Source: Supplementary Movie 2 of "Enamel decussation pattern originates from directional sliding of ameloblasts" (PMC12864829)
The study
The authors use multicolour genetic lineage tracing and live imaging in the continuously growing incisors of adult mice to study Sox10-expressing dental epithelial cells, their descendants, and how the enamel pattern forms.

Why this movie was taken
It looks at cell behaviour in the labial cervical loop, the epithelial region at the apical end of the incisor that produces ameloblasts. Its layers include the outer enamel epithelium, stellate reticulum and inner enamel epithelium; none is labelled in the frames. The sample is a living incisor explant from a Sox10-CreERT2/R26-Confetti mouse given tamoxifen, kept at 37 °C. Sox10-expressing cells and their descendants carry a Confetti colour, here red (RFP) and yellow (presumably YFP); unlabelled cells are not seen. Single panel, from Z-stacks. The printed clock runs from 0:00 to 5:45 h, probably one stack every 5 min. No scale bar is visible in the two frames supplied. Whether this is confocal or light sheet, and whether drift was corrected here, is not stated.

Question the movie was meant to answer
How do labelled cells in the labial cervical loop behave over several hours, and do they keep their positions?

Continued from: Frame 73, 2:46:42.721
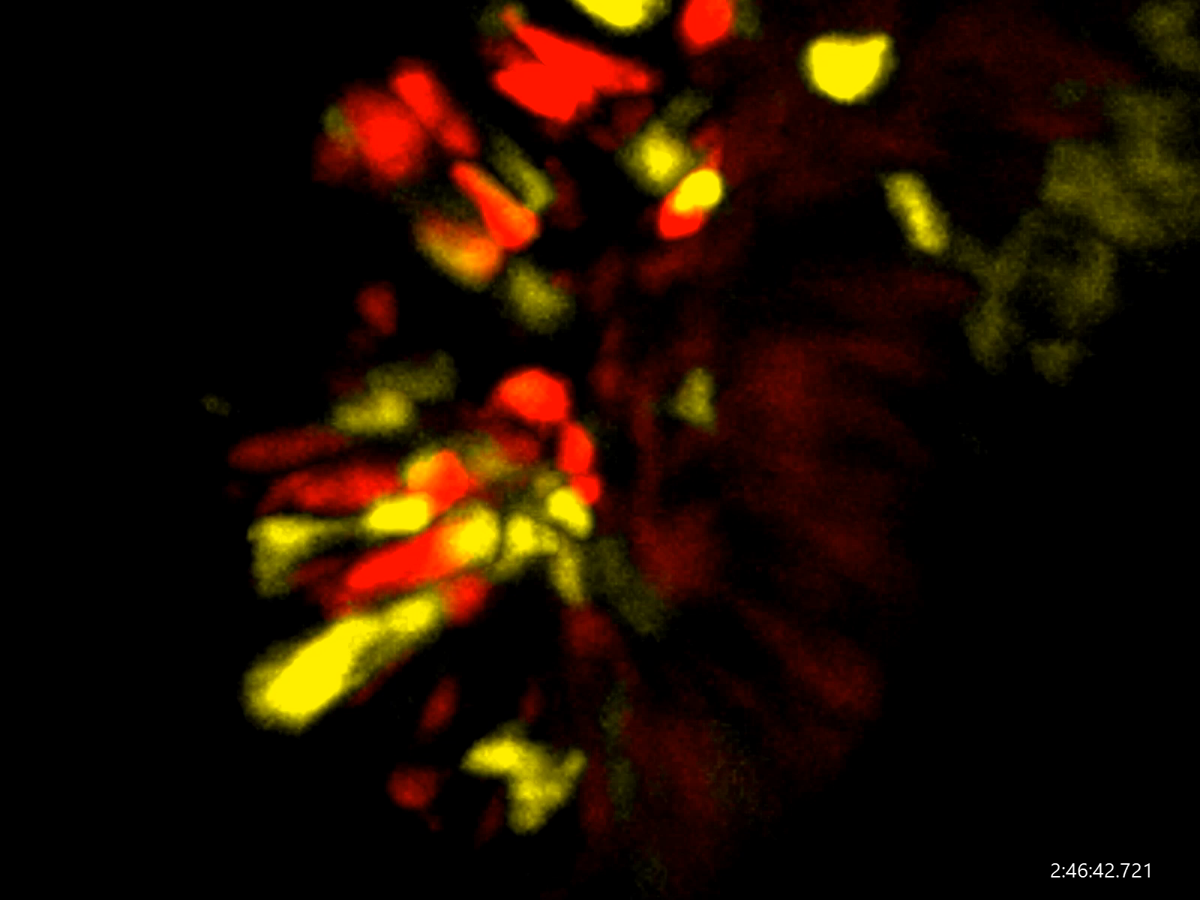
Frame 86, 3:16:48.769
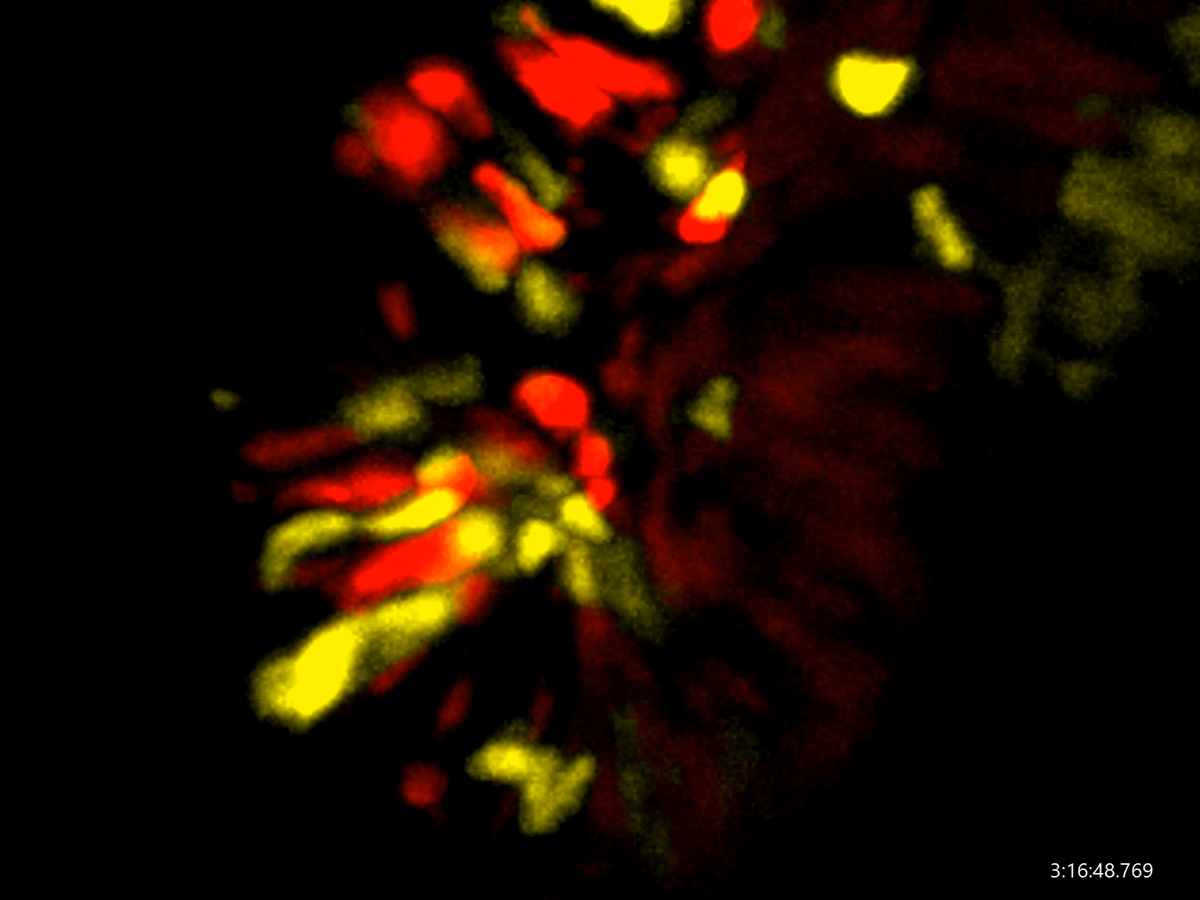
The wedged YFP fan cell keeps what it has moved inward. By about 3:00 its compact inner body has lengthened further toward the core between the same RFP neighbours and its thread-like waist has partly refilled, while its flared outer body keeps narrowing into a slim, curved arm. About half of its YFP signal still lies in the inner half of the fan, so the body has changed shape without returning outward. Preparation for mitosis now looks unlikely, because the cell stretched out without rounding or dividing. The cell body, perhaps with the nucleus, is probably advancing along a tall cell that is still anchored outside, though two touching cells are not excluded.

Just above the fan, the fainter of the two touching YFP bodies slides inward along its brighter partner, away from the fan's outer side. This relative movement is not shared drift; it could be crawling or a protrusion shifting its bulk.

The club-shaped YFP cell's swollen outer end dims at the margin as its inner part brightens. At the fan's inner end, a branched YFP body gathers into a small, round one, perhaps by retracting processes. The upper cells again shift more than the fan's lower edge, continuing the slight rotation or deformation of the explant.

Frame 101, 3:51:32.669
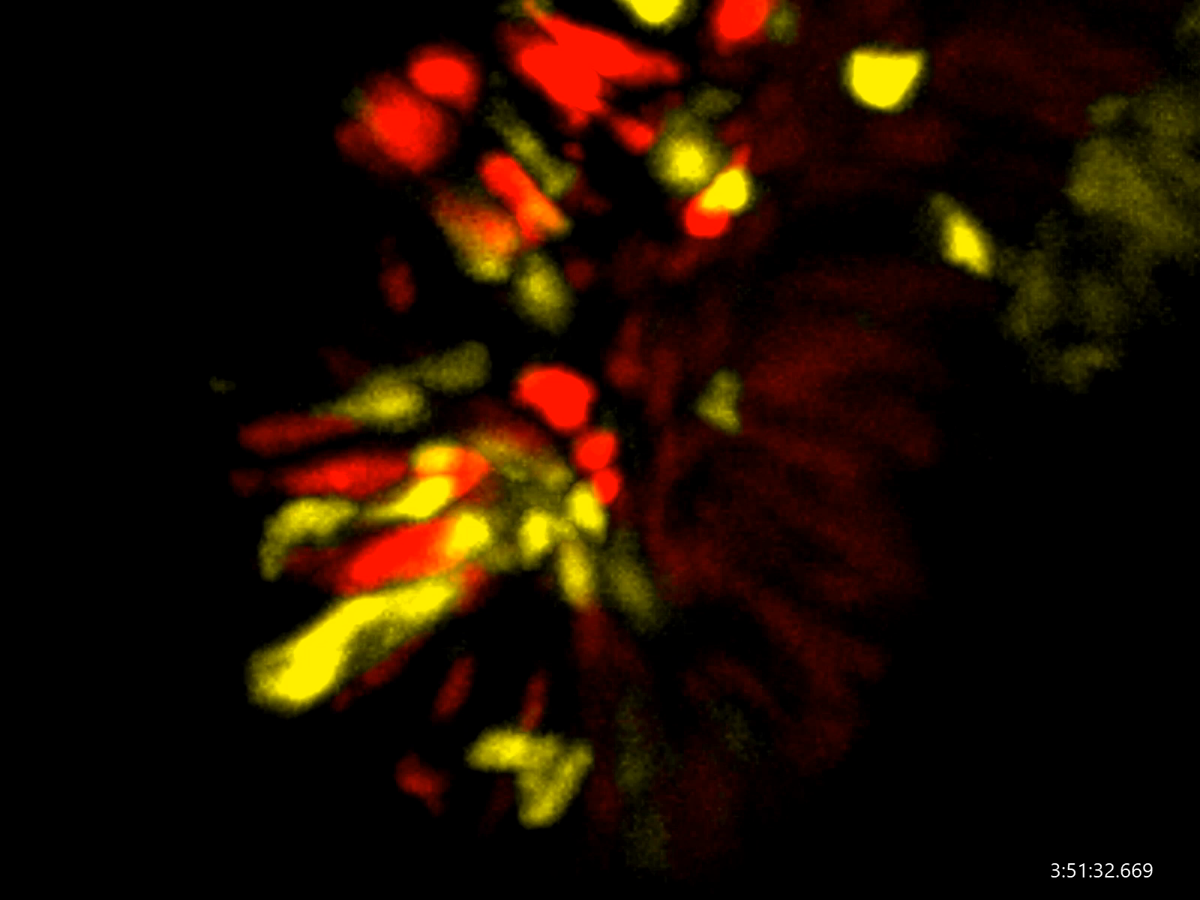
The isolated YFP cell far from the fan is polarising its contents without leaving its site. From about 3:28 its even rod thins at one end and gathers signal at the other, ending as a bright, compact body with a faint tail. Actomyosin contraction is probably drawing cytoplasm out of the tail, although a tilt could dim that end; without clear rounding, mitosis is unsupported.

In the fan, the wedged YFP cell pauses: its slim outer arm broadens and its inner part shortens, the waist staying thin, but its bulk stays inward. The club-shaped cell's bright outer bulge spreads along its length. Just above the fan, the brighter YFP body tapers outward while its fainter partner now lies mainly on its inner side, so the two are sliding apart along the radial direction.

Above, one RFP cell draws in its tail and rounds up, a possible but unproven premitotic change. Near the round YFP body there, a large RFP structure gains a bright knob, probably a short protrusion or a deeper cell coming into view. Most other neighbours hold their order.

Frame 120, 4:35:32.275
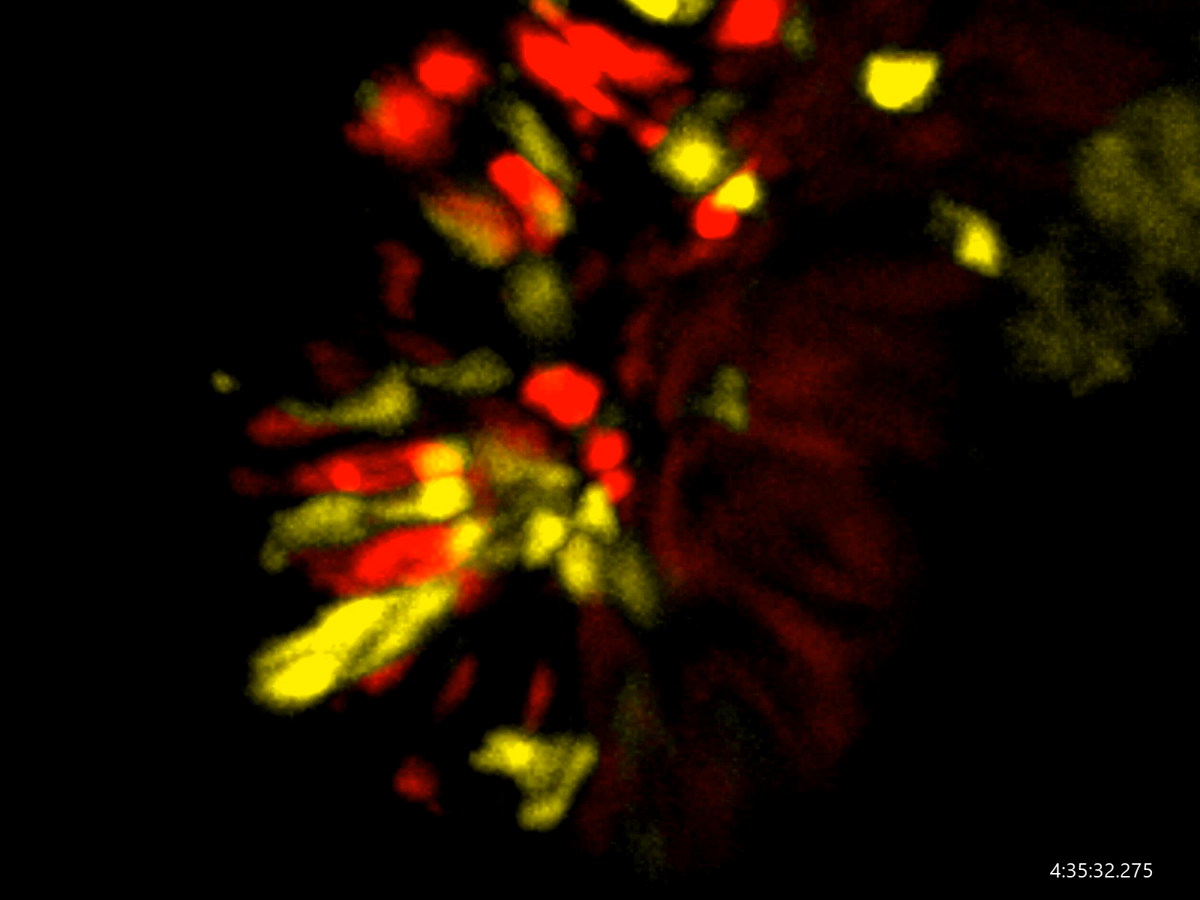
The fan cells keep redistributing material lengthwise. From about 4:05 the slender RFP cell beside the wedged YFP cell gathers a bright knot partway along its length as signal at its inner end fades, so cytoplasm, perhaps with the nucleus, is probably moving outward. The wedged YFP cell does not follow: its inner body rounds up near the fan's inner edge, while its outer arm becomes broad but dim, still joined by a thin waist.

The club-shaped YFP cell changes my reading: by 4:35 a dark seam separates two parallel bands along most of its length. It may be two tall YFP cells pressed side by side, so some of the inward flow I described may have been a second cell coming into view. They could be sisters, but no division is seen.

Just above the fan, the two YFP bodies have nearly parted by 4:17, the fainter lying closer to the top cell of the RFP chain and the brighter stretching outward, so this pair has changed its arrangement. Further up, a faint YFP cell becomes rounder, wider and dimmer, by premitotic rounding or a depth shift; its neighbour smooths its knobbed end into a spindle. Far away, the isolated YFP cell stays polarised at its site, its tail fainter and broader.

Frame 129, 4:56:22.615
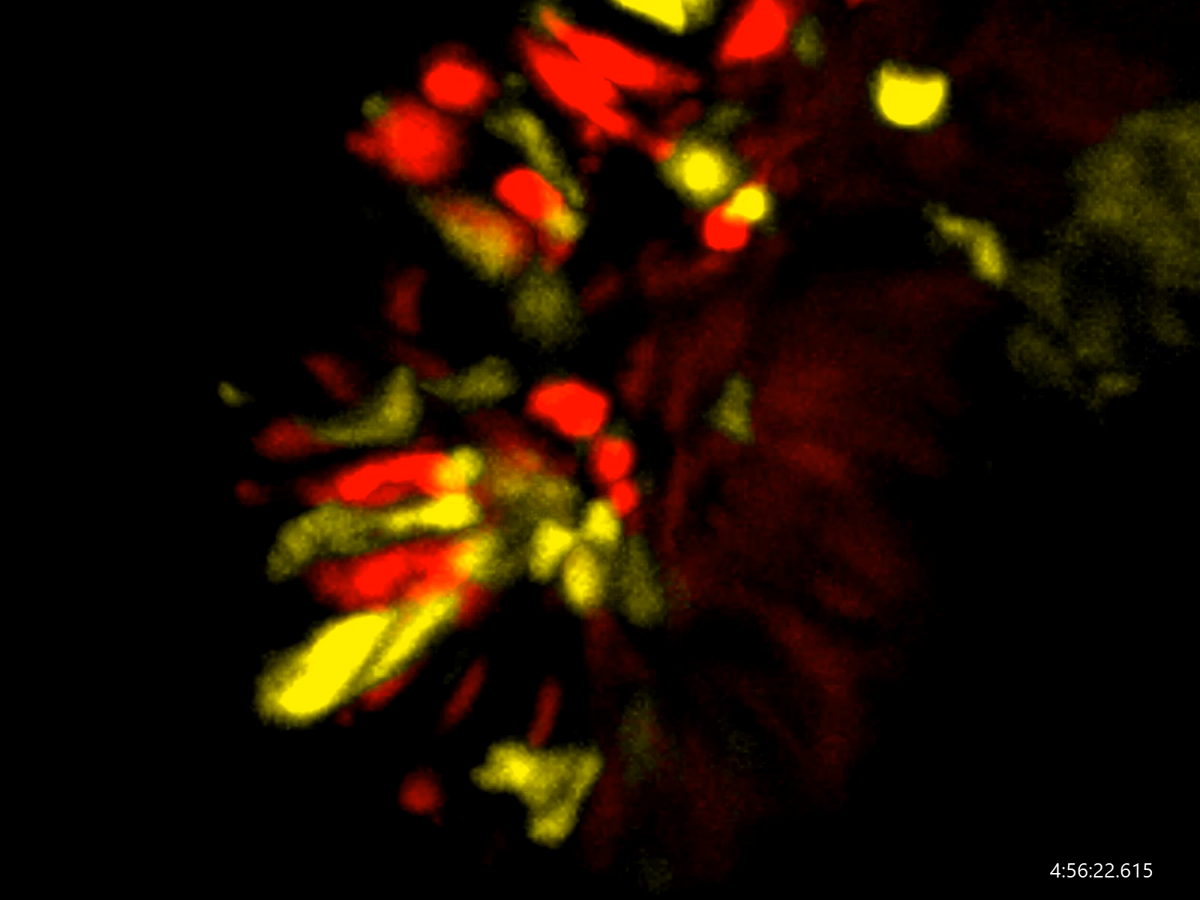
The isolated YFP cell far from the fan undoes its polarisation without leaving its site. From about 4:42 its bright body slims and dims while its tail sharpens, ending as a bent, fairly even strand. Cytoplasm is probably flowing back as contraction relaxes, so the earlier compaction was reversible and did not lead to division.

In the fan, the slender RFP cell's knot also disperses: by 4:51 it joins the inner end as one bright band. The neighbouring wedged YFP cell draws its rounded inner body out into a taper and thickens its waist again, favouring one deformable cell whose bulk remains inward. The seam in the club-shaped YFP structure persists and sharpens between a swollen outer body and a thinner band, strengthening the two-cell reading, though their kinship is unknown.

Above, an RFP rod beside the spindle-like YFP cell shortens into an oval, perhaps by contraction. Near the round YFP body, the large RFP cell lengthens into a taper pointing at the RFP knob beside it, probably extending a protrusion. Order in the fan holds, with no visible division.

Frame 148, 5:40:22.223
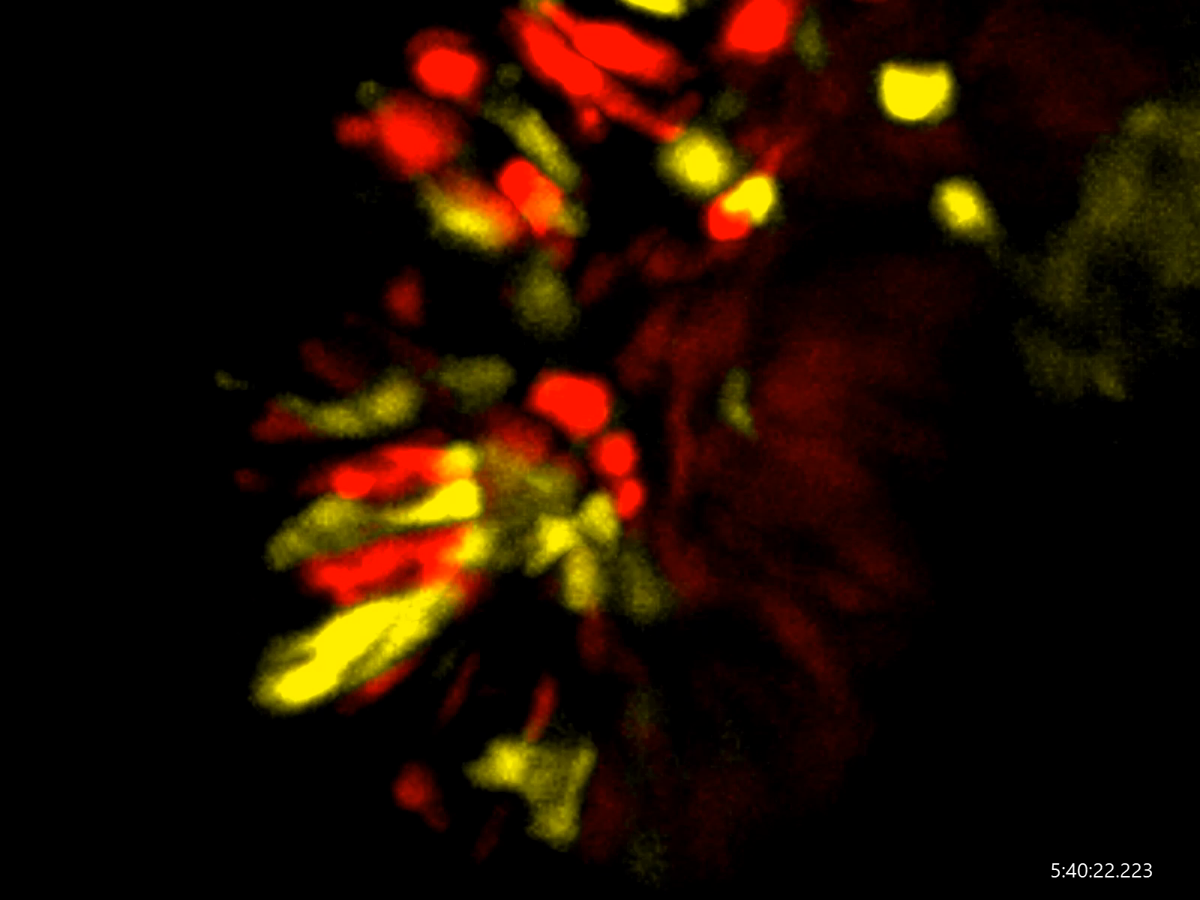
The isolated YFP cell far from the fan polarises again without leaving its site. It stays an elongated strand until about 5:19, then gathers its signal within some 20 minutes into a compact body at the end that was thinner at 4:56, leaving only a faint tail. Actomyosin contraction is probably drawing cytoplasm to that end, although tilt could hide the tail. Earlier compaction reversed, so this alone does not indicate mitosis.

Above the fan, the large RFP cell's taper becomes a long arm that reaches the round YFP body. It probably crawled or extended along a space between cells, though overlap in depth could mimic contact. In the angled pair, the outer, rounder member now shows strong YFP over its fading RFP. A traced cell should not change colour once Cre activity ends, so a YFP cell probably overlaps the receding RFP one.

In the fan, the wedged YFP cell's inner body edges further inward, and a knot reappears toward the outer end of the slender RFP cell. The club-shaped structure's seam persists to 5:33, then largely closes by 5:40; the rest of the fan changes no more than usual, so the two bands may simply be pressing together.

Over nearly six hours no labelled cell convincingly divides, but some have moved relative to their neighbours.

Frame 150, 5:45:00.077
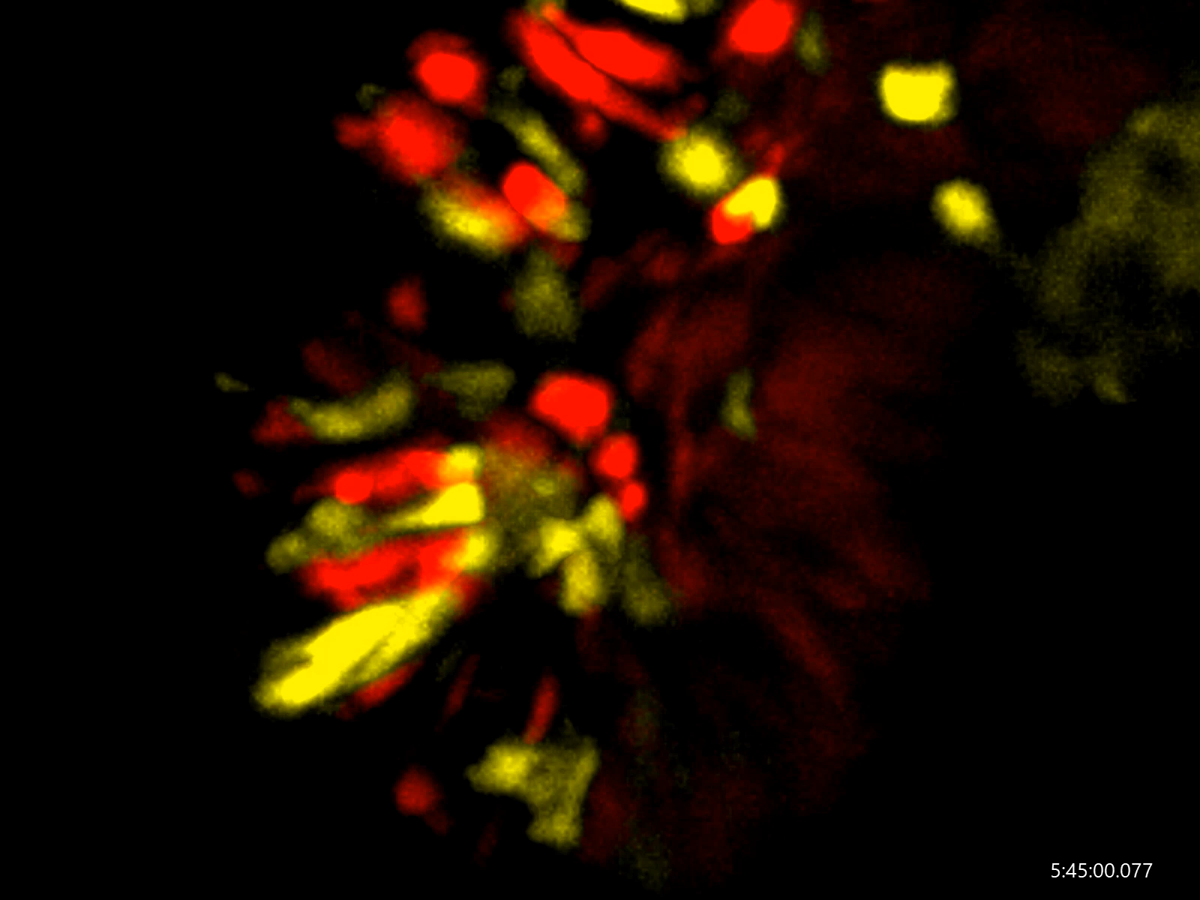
The labelled epithelium changes little in this final step: the cells hold their order and continue to reshape slightly in place. In the fan, the wedged YFP cell gathers a small bright swelling in its outer arm, still joined to the bright inner part, so a little of its contents is probably shifting. The YFP cell at the fan's upper edge loses its inner bulge and becomes an evenly curved band, with its former partner now standing apart on the inner side.

The dark seam in the club-shaped YFP structure partly reappears, so its closure at 5:40 was weak evidence against two adjoining cells. A fold or a small depth change could also explain it.

Far from the fan, the isolated YFP cell stays compact with a faint tail, neither dividing nor moving away. Over 5:45 h, most labelled cells are therefore dynamic in shape and stable in neighbourhood, but the wedged YFP cell has carried most of its signal from the outer to the inner part of the fan, and one YFP body beside it has slid inward past its partner. Whether either has entered the stellate reticulum cannot be judged without layer markers.

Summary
The labial cervical loop supplies ameloblasts to the growing incisor. RFP and YFP mark Sox10-expressing cells and their descendants here, so labels report ancestry, while unlabelled neighbours go unseen.

Most labelled cells reshape while keeping their neighbours, but a few shift their bulk toward the core. The wedged YFP cell of the fan starts with a swollen outer end and a thin inward stalk. It seems to split by 1:42, is joined by 1:56, and by 2:46 holds about half its YFP in the inner half of the fan, against about 14% at the start; by 5:45 the share is near 64%. Its midpoint has moved inward by about 40% of the fan's depth, mostly between 1:46 and 2:46. A neighbouring RFP cell does not shift inward with it, so drift is not the cause. Just above the fan, one YFP body slides inward past its partner, nearly parting from it by 4:17. A large RFP cell further up grows a long arm between about 3:40 and 5:40.

The RFP chain pinches from about 1:00 into a row of bodies that keeps its order. The club-shaped YFP structure shows a seam by 4:35, perhaps two adjoining cells. The isolated YFP cell compacts, elongates and compacts again at its other end. No division is convincing. The explant also turns by about 6°, mostly after 2:20, and the jump at 2:16 looks like recentring of the field.

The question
This movie answers partly. Labelled cells change shape over minutes to hours, and most keep their places. The exceptions move inward: the wedged YFP cell shifts its bulk and the YFP body above the fan changes its neighbours. The authors describe the movie as showing cells migrating from the outer enamel epithelium into the stellate reticulum. These two cells fit that direction if the fan is outer enamel epithelium, but no layer is marked. The wedged cell still has an outer arm at the end, so it is caught in progress, not shown to have left.

A small round YFP cell near the isolated one dims sharply by 0:30 and lingers as a faint spot until at least 3:46. It may have left the imaged depth, faded or died. One member of the angled RFP pair is overlaid by YFP by 5:40, so not every cell can be followed.

Depth shifts, saturated signal, sparse labelling and unmarked layers limit the answer. New images come only about every 5 min, although the clock advances more often. In the companion movie of ameloblasts, tall cells shorten and round up within about three hours, so stress in the explant could contribute to shape changes.

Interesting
First, the wedged YFP cell moves its bulk inward along a pre-existing thin stalk while its total YFP stays roughly constant. This could be the cell body leaving an outer layer, or nuclear migration within a tall cell. Such nuclear movement is known in other pseudostratified epithelia, and in zebrafish retina it is driven mainly by actomyosin (PMC2791877). I am fairly confident of the inward shift, less so of the cause. A nuclear reporter, a membrane label and longer imaging would show whether the outer attachment is lost; acute myosin inhibition would test the motor.

Second, the isolated YFP cell compacts toward one end, relaxes, then compacts toward the other (3:28–5:40). It may be probing its surroundings or contracting while anchored. I am fairly confident of the reversal, less so of contraction, because tilt contributes. Full Z-stacks with an actin reporter would test it.

Third, the two YFP bodies above the fan slide apart in opposite radial directions. They may be two cells exchanging contacts, or one cell stretching until its bridge is too thin to see. My confidence in two cells is moderate. Membrane and nuclear labels would count them; layer markers afterwards would show where each ended up.

